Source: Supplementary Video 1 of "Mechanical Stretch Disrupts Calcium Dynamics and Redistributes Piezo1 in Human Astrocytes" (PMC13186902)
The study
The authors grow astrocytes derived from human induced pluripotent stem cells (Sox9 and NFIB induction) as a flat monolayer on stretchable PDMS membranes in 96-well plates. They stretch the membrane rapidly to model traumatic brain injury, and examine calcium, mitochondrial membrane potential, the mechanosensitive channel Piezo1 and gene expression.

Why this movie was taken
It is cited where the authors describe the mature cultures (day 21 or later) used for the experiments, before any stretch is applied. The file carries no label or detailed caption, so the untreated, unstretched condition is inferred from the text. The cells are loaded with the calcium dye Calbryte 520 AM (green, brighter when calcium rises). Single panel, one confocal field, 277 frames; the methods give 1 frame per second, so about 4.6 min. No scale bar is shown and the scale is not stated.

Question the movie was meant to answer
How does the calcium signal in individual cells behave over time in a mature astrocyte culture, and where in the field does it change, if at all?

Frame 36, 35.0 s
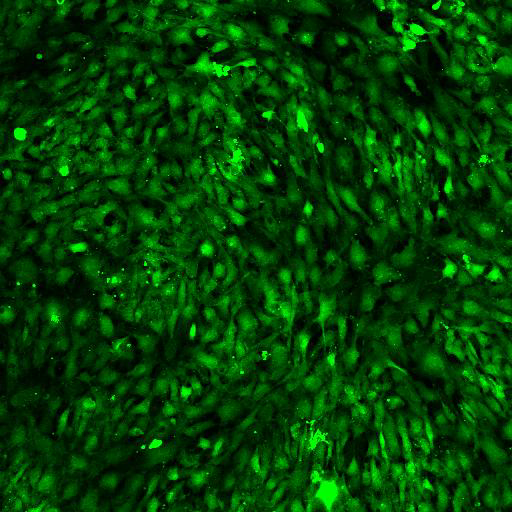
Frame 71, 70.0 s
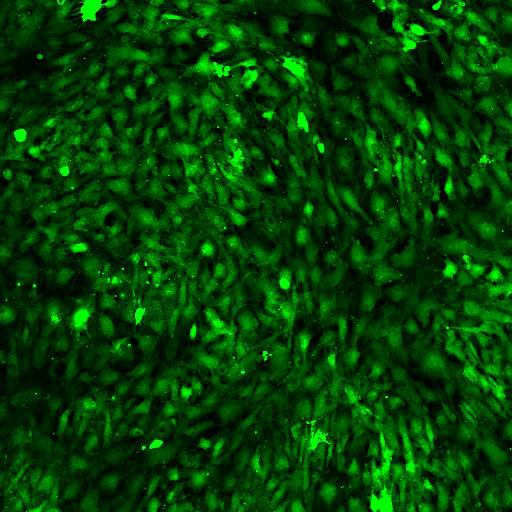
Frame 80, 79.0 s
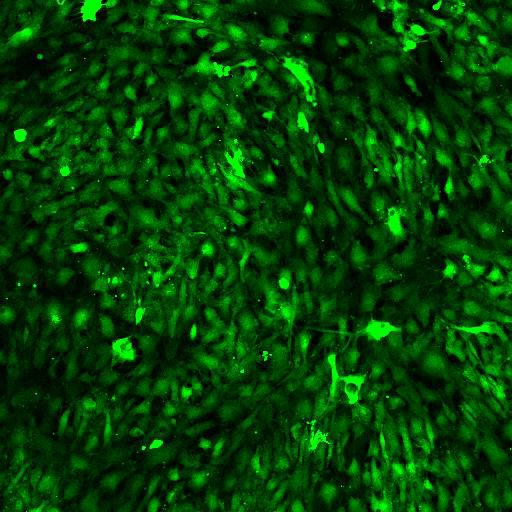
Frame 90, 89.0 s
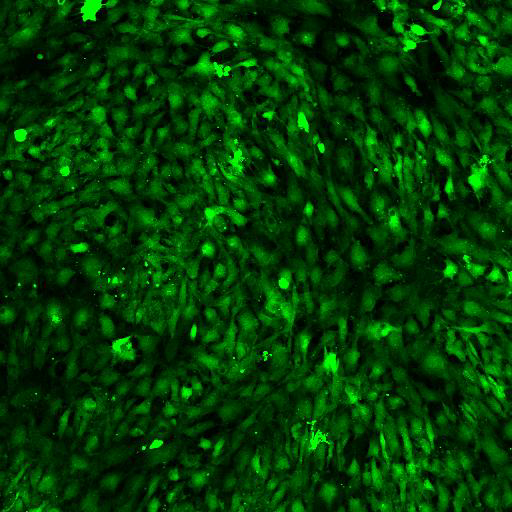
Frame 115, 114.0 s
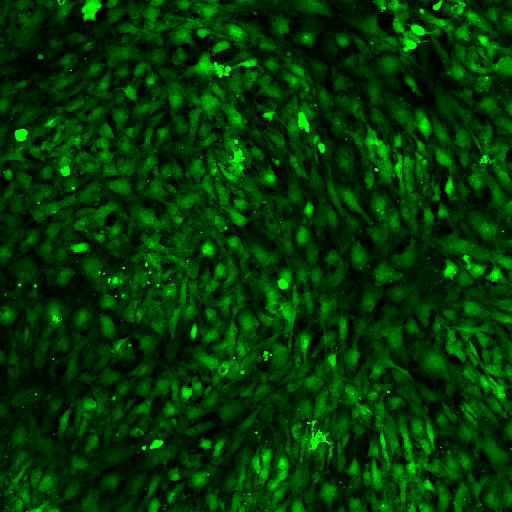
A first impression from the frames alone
Firing rate swells across the whole sheet with no front, and the expected echo does not appear. My notes put new calcium onsets at about one every three seconds before 35 s, about two a second at 58 to 80 s, and low again by 115 s. Active cells were scattered, with no spatial order of onset, so a classic ATP or gap-junction wave does not explain the swell. Many cells repeat after about 90 to 140 s, so shared refractoriness should give a second swell near 160 to 210 s. The sheet instead stays sparse until about 240 s and then rises modestly. This suggests a slow, shared change in excitability that acts on each cell's chance of firing (inference). Possible causes are ambient ATP, temperature, light exposure or a medium disturbance. One swell in one field could also be a chance fluctuation or a handling artefact.

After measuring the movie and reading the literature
Scattered astrocytes fire more together, without slow wave
In one film of a resting human astrocyte sheet, scattered cells became about two to six times more likely to start a calcium pulse for roughly 25 seconds, with no slow wave crossing the field; what caused it was not tested.

The cause of this swell cannot be tested here: there is one movie, one field and one clear swell. What follows is about what is seen.

A resting sheet of human astrocytes does not flicker at a steady rate. From 58 to 81 s, calcium transients began at 2.1-2.4 per second, against 0.3-0.6 before 35 s, 0.8-1.2 just before the swell and 0.4-0.6 at 160-210 s. At 78 s, 6.7% of the field was active. The first reader's counts were essentially right.

Chance among independent cells does not explain it. The fullest 25 s held 59 onsets. None of 4,000 simulations reached that with a constant rate (at most 48), with each site keeping its own rhythm (46), or with patches of the field keeping theirs (51). Nor is it optical: quiet pixels follow smooth bleaching within about 1%, drift is slow and uniform, and artificial transients are found at all times. Transients keep their 10 s width and amplitude, so more cells fire, not harder.

There is no slow wave. Onset time did not depend on position. A made-up front crossing in 20 s would be found in 85% or more of trials; one crossing in 10 s usually would not. 'Whole sheet' needs a limit: all 16 sectors had onsets, but between 1 and 9 each, and five peaked at another time. Very local coupling was borderline (p 0.05 at best).

On the echo, the reader was right that 160-210 s is quiet. Swell sites fired less than expected from 91 to 215 s, and more after 240 s: 17 of 68, with 9.5 expected. That suggests partial re-entry of the same sites. But 45 of 68 never fired again, 23 of 40 late sites were new, early swell sites did not return earlier (rho 0.09), and the excess fades to p = 0.10 at the strictest threshold. So a timed echo is not shown; a second modest shared rise fits as well or better.

My reading is a brief, shared rise in firing chance (inference, about 90%). Whether it came from the culture, or from laser light, washing or temperature, is open, near even.

The paper uses the movie only to show that transients occur, and sums activity over each recording; none of its five figures shows calcium over time. The nearest known result is slow, distance-independent coordination in rat cortex. What is left is a discrete swell in a human astrocyte culture, with one practical point (inference): a 4.6 min recording may catch or miss such a swell.

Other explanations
1. Response to recording start (blue laser) or settling after wash and transfer. FOR: main swell early in the film; dye bleaches about 37% in quiet pixels; three DPBS washes before imaging; drift slows after about 110-130 s. AGAINST: 60 s delay, no step in brightness or position, activity rises again after 240 s. About 45%; not excluded.
2. Chance among independent cells. AGAINST: uniform, per-ROI shift and block-shift nulls all fail, 0 of 4,000 each. Independent cells phase-aligned by an earlier disturbance are really rival 1. About 3%.
3. Slow ATP or gap-junction wave. AGAINST: no order of onset; a 20-30 s front would be found. Under 5% for a slow single front. A front crossing in 10 s or less, or many small local waves, is not excluded; diffusible ATP without a visible front also remains possible.
4. Focus, lamp or detection artefact. AGAINST: checks. FOR: the sharpness index rises at 70-90 s, though it includes the bright active cells. About 2%.
5. For the late rise: fixed recovery time (echo) against a second shared rise. The fixed-interval test came out against an echo (rho 0.09, n = 17), with low power because both windows are narrow. A second rise that catches some of the same susceptible cells fits slightly better.

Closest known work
NEAREST OPENED: PMC387267 (passages), rat cortical astrocytes in vivo: cross-correlograms with 10-100 s central peaks, no distance dependence at baseline; authors suggest common synchronising inputs. Same: slow, distance-independent coordination. Differs: in vivo with neurons and vessels. What is left as new: a single discrete swell in a human astrocyte culture described as a monoculture.
PMC3342170 (passages): human NT2-derived astrocytes, rhythmic calcium, mean interval 93 s. Differs: co-cultured with neurons; no population swell in the passages read.
PMC5660104 (passages): mouse astrocyte cultures with electrical bursts that slowly wax and wane as, the authors infer, more cells join. Differs: electrical, minutes to hours, no cell map.
PMC9247335 (passages): human hNT astrocytes, calcium avalanches built from spatially joined cells. Differs: contact is required by definition.
PMC5640625 (title and opening only): mechanically evoked waves; differs by having a front.

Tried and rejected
Drift, duplicates, lamp change, bleaching-related loss of detection: rejected as causes. Constant rate, independent ROI rhythms, independent blocks: rejected. Slow planar or radial front: rejected down to about 20 s crossing time, not below. Larger or longer transients in the swell: rejected. My own first reading, a fixed-interval echo at 170-210 s: not supported by the onset-to-onset test and withdrawn. First injection run had too few late trials and was repeated. The first reader's 90-140 s echo: intervals too broad to predict one. Searches for light-evoked astrocyte calcium gave no direct match in titles and openings.

